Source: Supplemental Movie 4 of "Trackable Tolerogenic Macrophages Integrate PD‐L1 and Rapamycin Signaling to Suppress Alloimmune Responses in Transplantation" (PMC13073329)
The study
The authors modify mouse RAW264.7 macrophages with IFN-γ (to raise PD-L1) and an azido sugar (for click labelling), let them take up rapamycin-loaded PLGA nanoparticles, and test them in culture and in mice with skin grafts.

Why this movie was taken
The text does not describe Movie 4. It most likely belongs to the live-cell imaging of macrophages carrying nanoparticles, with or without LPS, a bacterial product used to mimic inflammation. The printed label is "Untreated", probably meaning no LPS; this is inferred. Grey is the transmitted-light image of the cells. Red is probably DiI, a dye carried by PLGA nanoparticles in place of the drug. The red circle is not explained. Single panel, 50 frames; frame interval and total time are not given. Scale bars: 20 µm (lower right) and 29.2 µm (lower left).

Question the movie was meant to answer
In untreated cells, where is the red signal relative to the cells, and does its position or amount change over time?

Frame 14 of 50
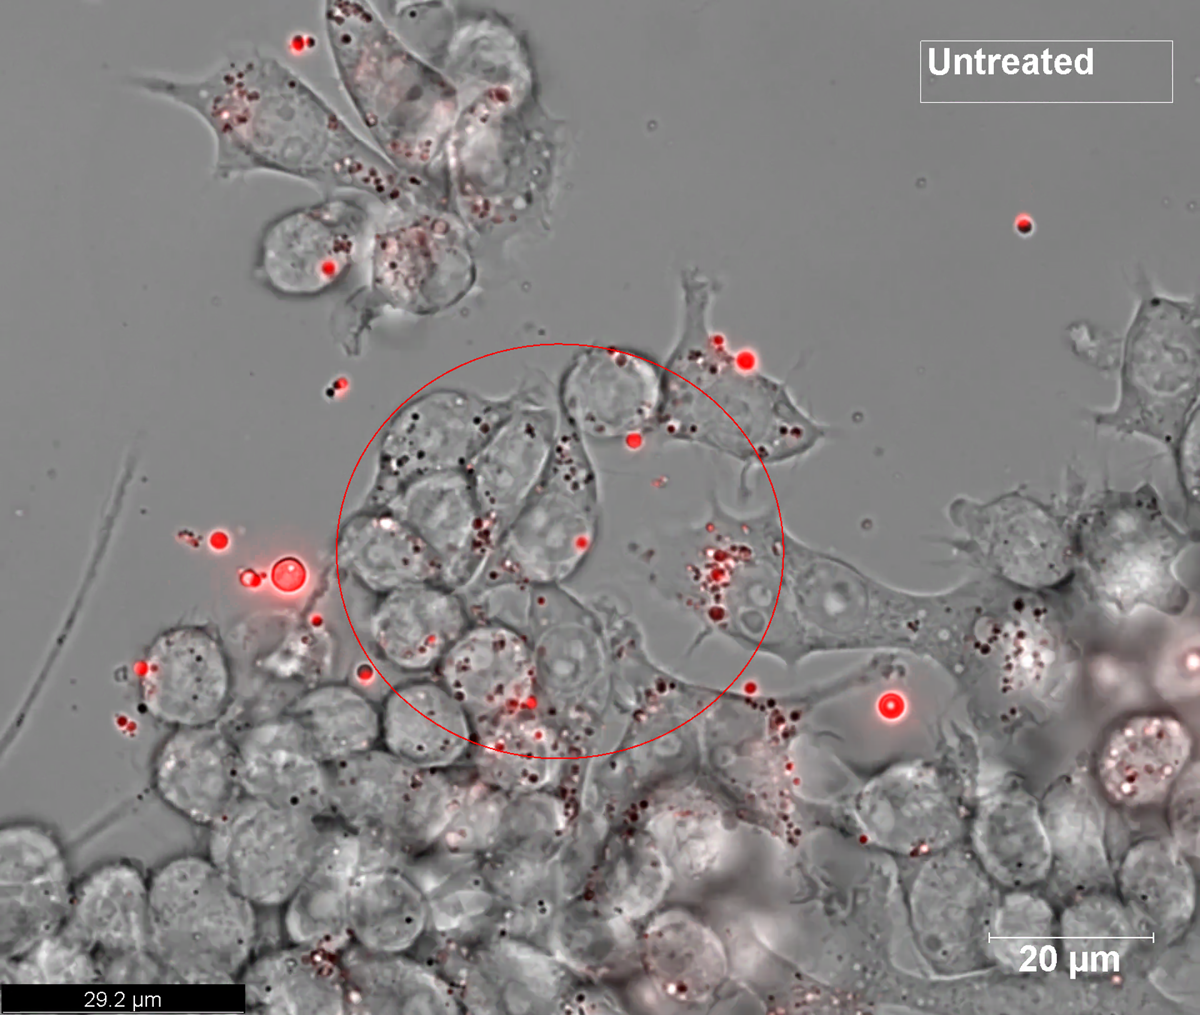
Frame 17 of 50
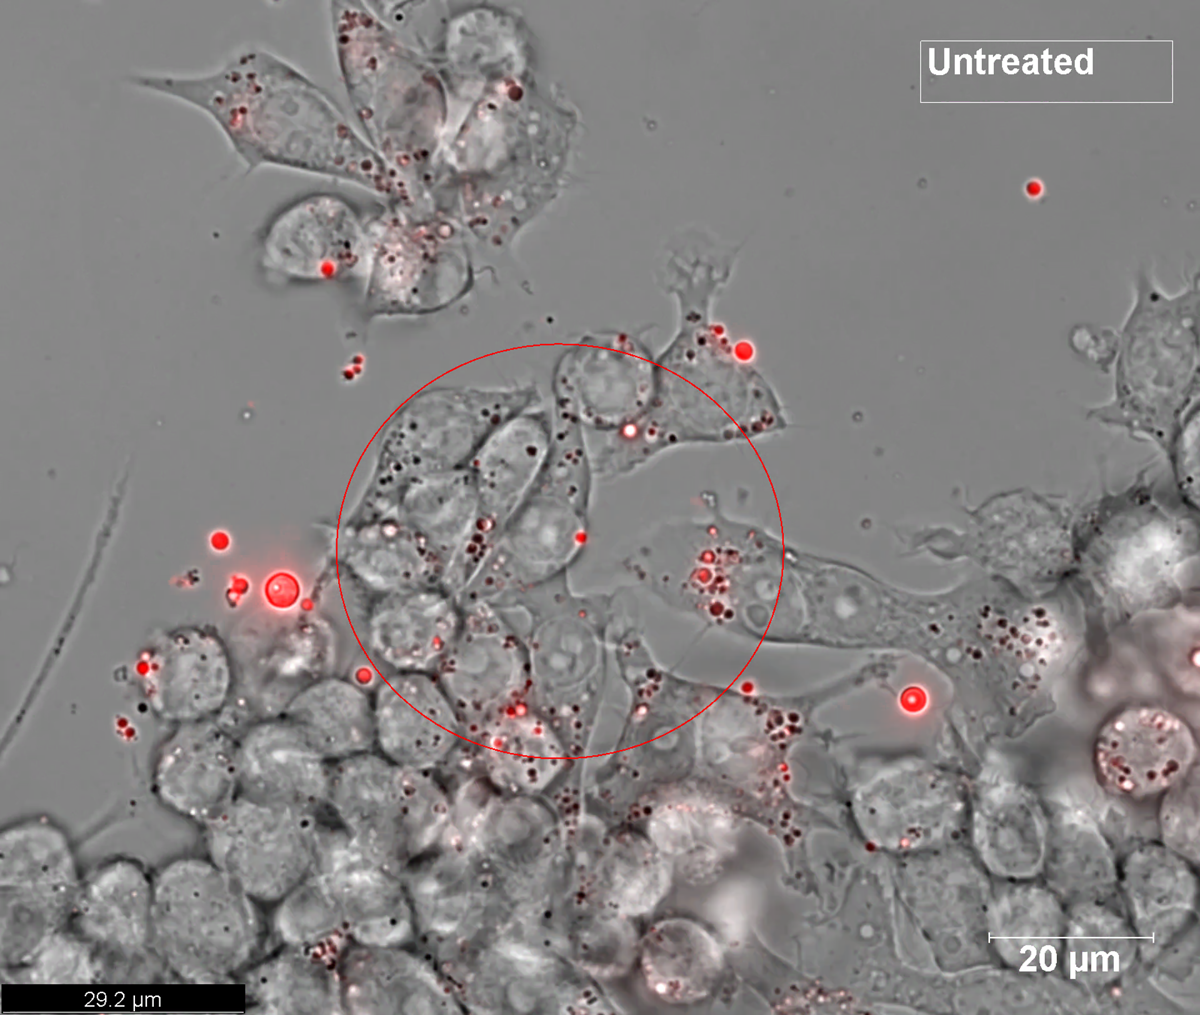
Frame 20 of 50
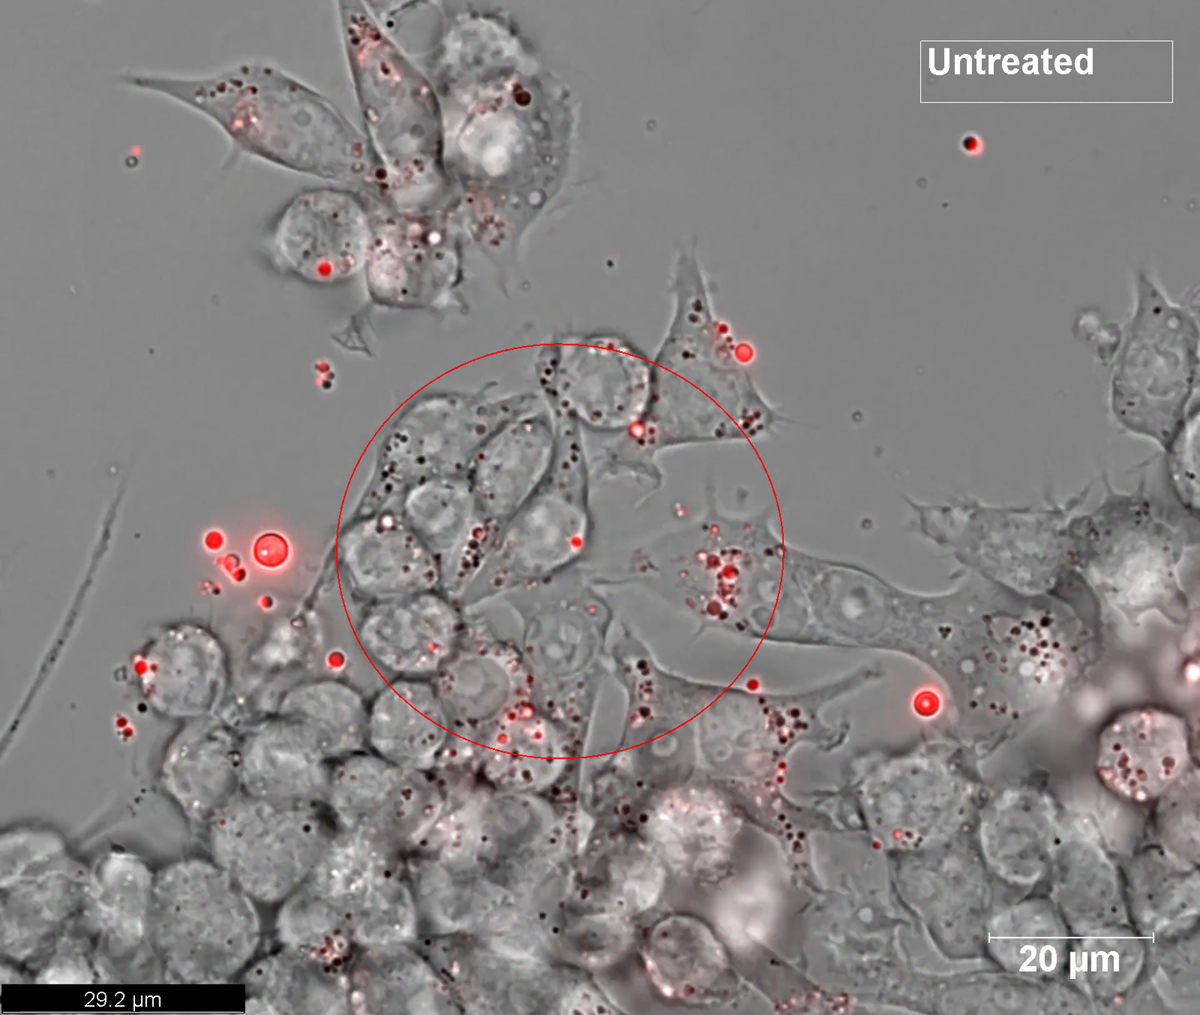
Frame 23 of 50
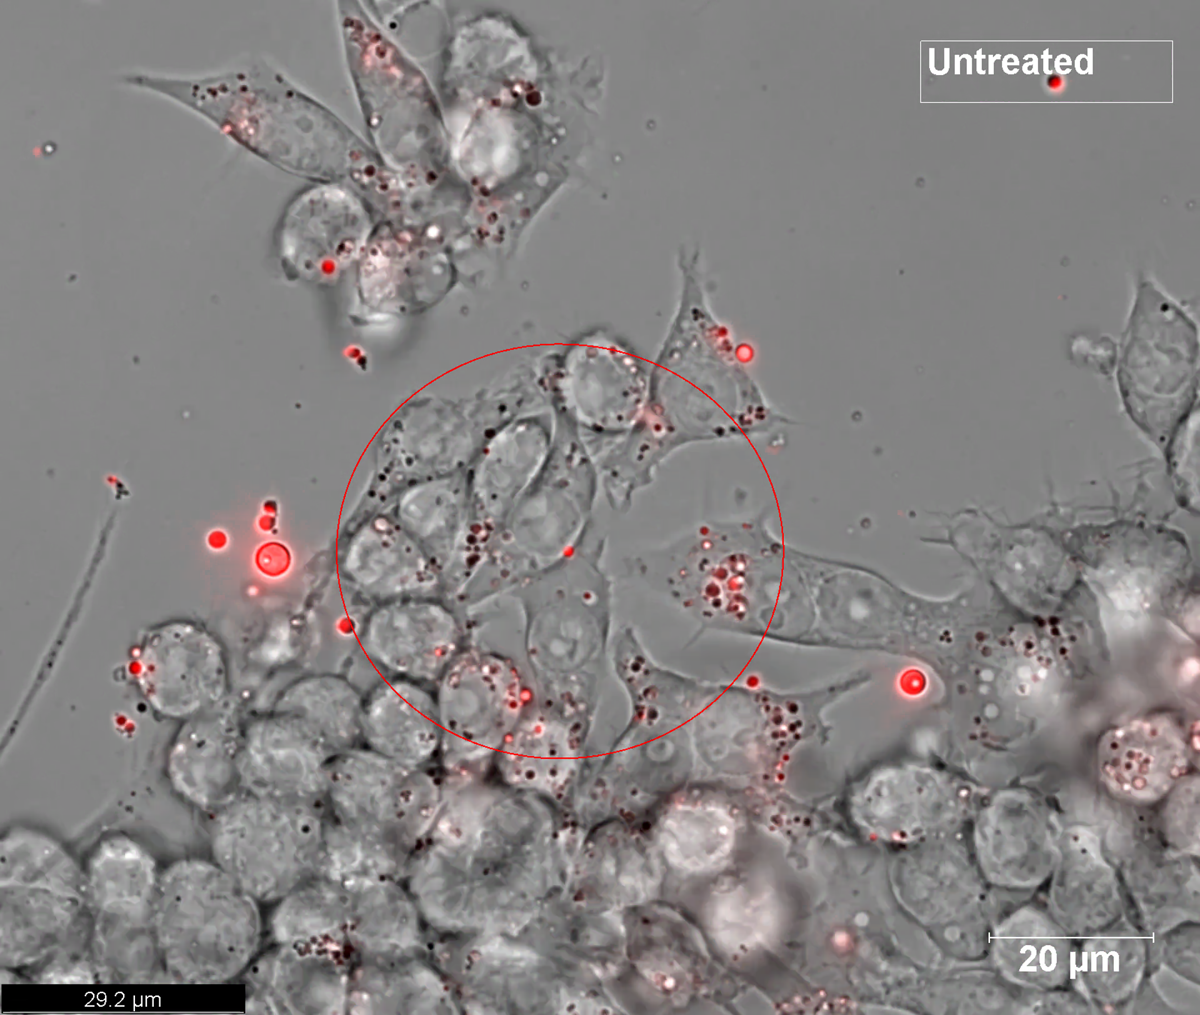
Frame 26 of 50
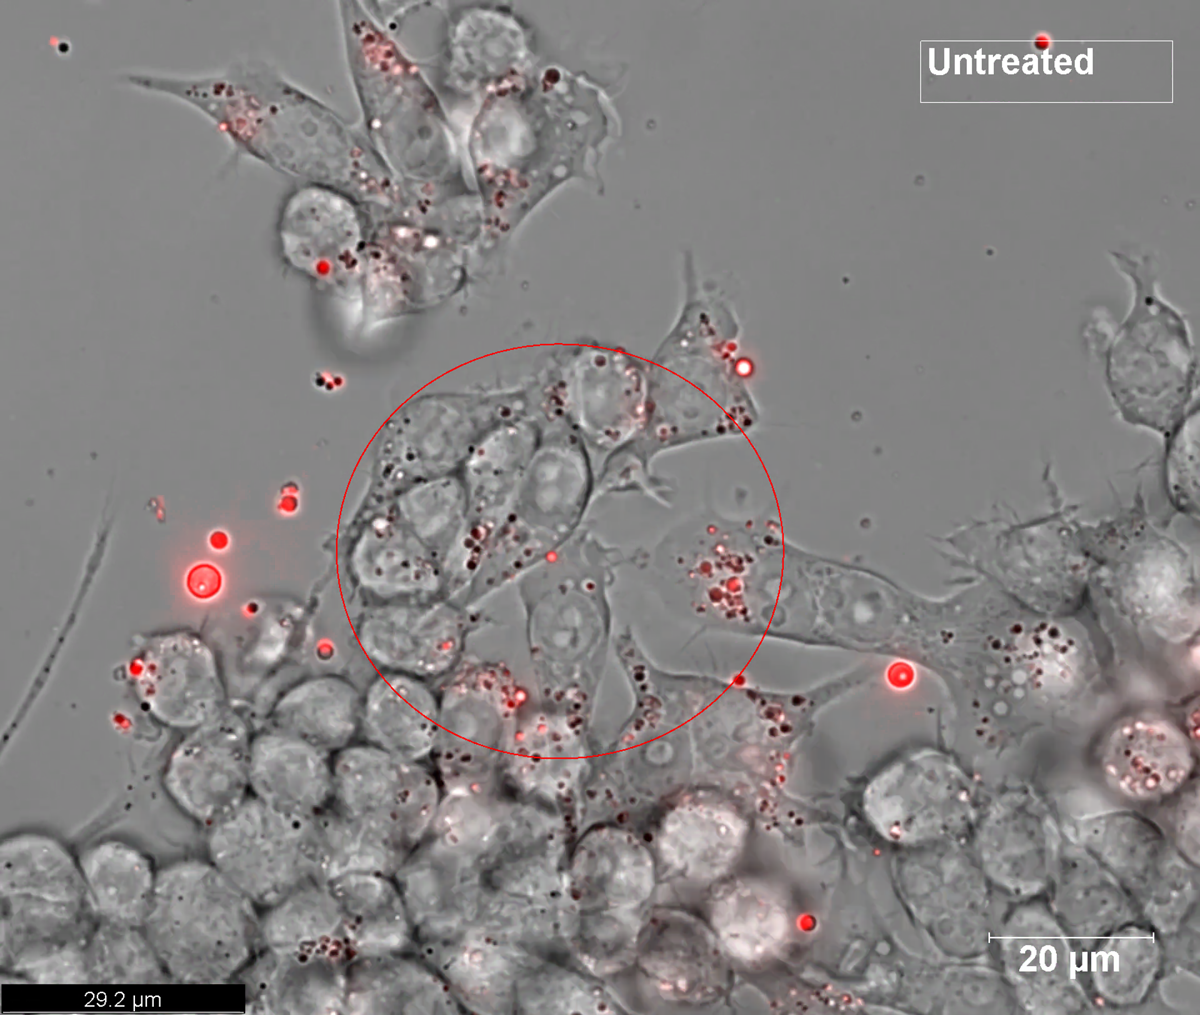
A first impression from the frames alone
Bright and dye-poor granules occupy opposite ends, each beside a different nucleus. The packed granules next to the nucleus with two nucleoli are strongly DiI-positive. The similar-sized granules at the other end, on the side of the nucleus with one large nucleolus, look mostly dark. A thin line lies between the nuclei in several frames from about frame 13. Both granule groups are slow and densely packed, so channel misregistration is a weaker explanation here than for tumbling particles. Inference: these may be two tightly apposed cells moving as a unit, each with its own loading history. Alternatively, one binucleate cell may hold two vesicle populations at opposite poles, as could follow fusion of differently loaded cells (RAW264.7 cells are known fusion-competent osteoclast precursors). The far-end granules may also belong to a third cell.

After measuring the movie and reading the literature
Unevenly dye-loaded granules flank two adjacent macrophage nuclei
In one elongated body with two nuclei (a single example), dark granules at one end carry about three times more nanoparticle dye than those at the other end in all 50 frames, but the movie cannot settle whether this is one two-nucleus cell or two touching cells.

Macrophages that swallow nanoparticles store them in vesicles that look like dark beads in transmitted light. The question is whether one elongated body with two nuclei holds brightly dye-filled beads at one end and dye-poor beads at the other, and what that means. The tests that would decide the meaning (membrane dye, z-stack, a continuity test) cannot be run on these files. This is one body in one field.

The difference is real. Movies 5 and 6 are the separate red and grey channels of this field, so dye was measured on granules found in grey alone. Left granules have a median net red of 28.9 against 9.6 on the right. The left is higher in 50 of 50 frames, about threefold. Matching for size and darkness does not remove it, the channels align to a pixel, and neither end changes over four quarters of the movie. Height relative to focus remains untested.

Three details change. The pattern exists from frame 1. The right-hand granules are dim rather than empty. The bright end is mixed: 19% of its detections are as dim as those on the right, including a pair beside the left nucleus. So this is a bright-and-dim mixture against a uniformly dim set, and "each nucleus has its own granule type" is too neat.

One cell or two? A bright line lies between the nuclei. Measured across the body, its unbroken part is only 15-34 px, whereas a contact between cells elsewhere in the field is continuous over 139 px. Its forked ends follow the nuclear envelopes, as squeezed cytoplasm would. That leans towards one binucleate cell (about 45%). Two touching cells (about 40%) stay open, because a tilted membrane could fade, the ridge with gaps covers much of the width in two of four windows, and no granule is seen to cross. A third, rounded cell beneath many of the right-hand granules is less likely (about 10%), since a trio in flat cytoplasm near the right nucleus is equally dim. Artefact takes the remaining 5%.

Whether such steps are common is not shown: five regions in the LPS field differ at most 2.8-fold, and touching ones at most 1.4-fold.

The passages and figures examined do not report this; Fig. S12 could not be opened. Binucleate RAW264.7 cells after particle uptake and unequal inheritance of particles at division are published. What is left is one example of unequal vesicle loading at opposite ends, cause untested.

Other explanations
1) Two closely apposed cells with different loading histories, about 40%. For: the line; lack of visible exchange; bright granules confined to the left in all 50 frames. Against: the line is not a continuous septum by the same measure that finds a known contact; the left end also holds dim granules; touching LPS boxes differed little (11.2, 15.4, 11.7), so a threefold step between neighbours was not reproduced there, though boxes are not traced cells.
2) Right-hand granules belong to a third, rounded cell, about 10%. For: in frames 3-32 many overlie a bright rounded object. Against: a trio in flat cytoplasm near the right nucleus, apart from that object, is equally dim (net 8-12, frames 14-32), and in frames 36-50 the granules lie in or at the edge of the flat sheet.
3) Imaging artefact (focus, registration, bleaching, saturation), about 5%. Against: matched size and darkness, 0-1 px registration, stable medians. Granule height relative to the fluorescence focal plane cannot be tested without a z-stack.
Compatible with all: some dim granules may be lysosomes or lipid droplets with few particles; no marker was imaged.

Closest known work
Nearest, passages read: PMC5127043. 30 nm polystyrene particles in RAW264.7 raise binucleate cells from 0.83% to 9.97% at 24 h through failed cytokinesis. Same: cell line, particle-filled vesicles, binucleate cells. Left as new: bright and dim vesicle groups at opposite ends, in one example and with cell identity unproved.
PMC7671523 (passages read): unequal nanoparticle inheritance by daughter cells, reviewed and simulated; would explain unequal neighbours. Not macrophage-specific.
PMC8399891 (passages read): DiI in PLGA stays with particles on uptake without membrane staining, though about 38% moved to liposomes; supports DiI as a particle label, with caution.
PMC11600601, PMC9986822 (search openings only): macrophage fusion and multinucleation.

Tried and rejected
Nuclear co-movement: the left track drifted in a check and before about frame 30 in a check, so no co-movement statistic is used; frames 33-49 give a separation of 65-70 px, which fits one cell or two adherent cells.
Space-time plot for granules crossing: none seen, but the burned-in circle and a free bead block part of the strip, so it is weak.
Field tile map: pools cells and free particles, rough only.
My first draft put two cells ahead, on the look of the line; the line-span test went against that and I lowered it.
My first draft also called threefold differences ordinary from the LPS field; the box medians there (greatest ratio 2.8, touching boxes at most 1.4) do not support that, although spread within boxes is broad (10th-90th percentile 0.5-29.5 and 1.4-28.5).

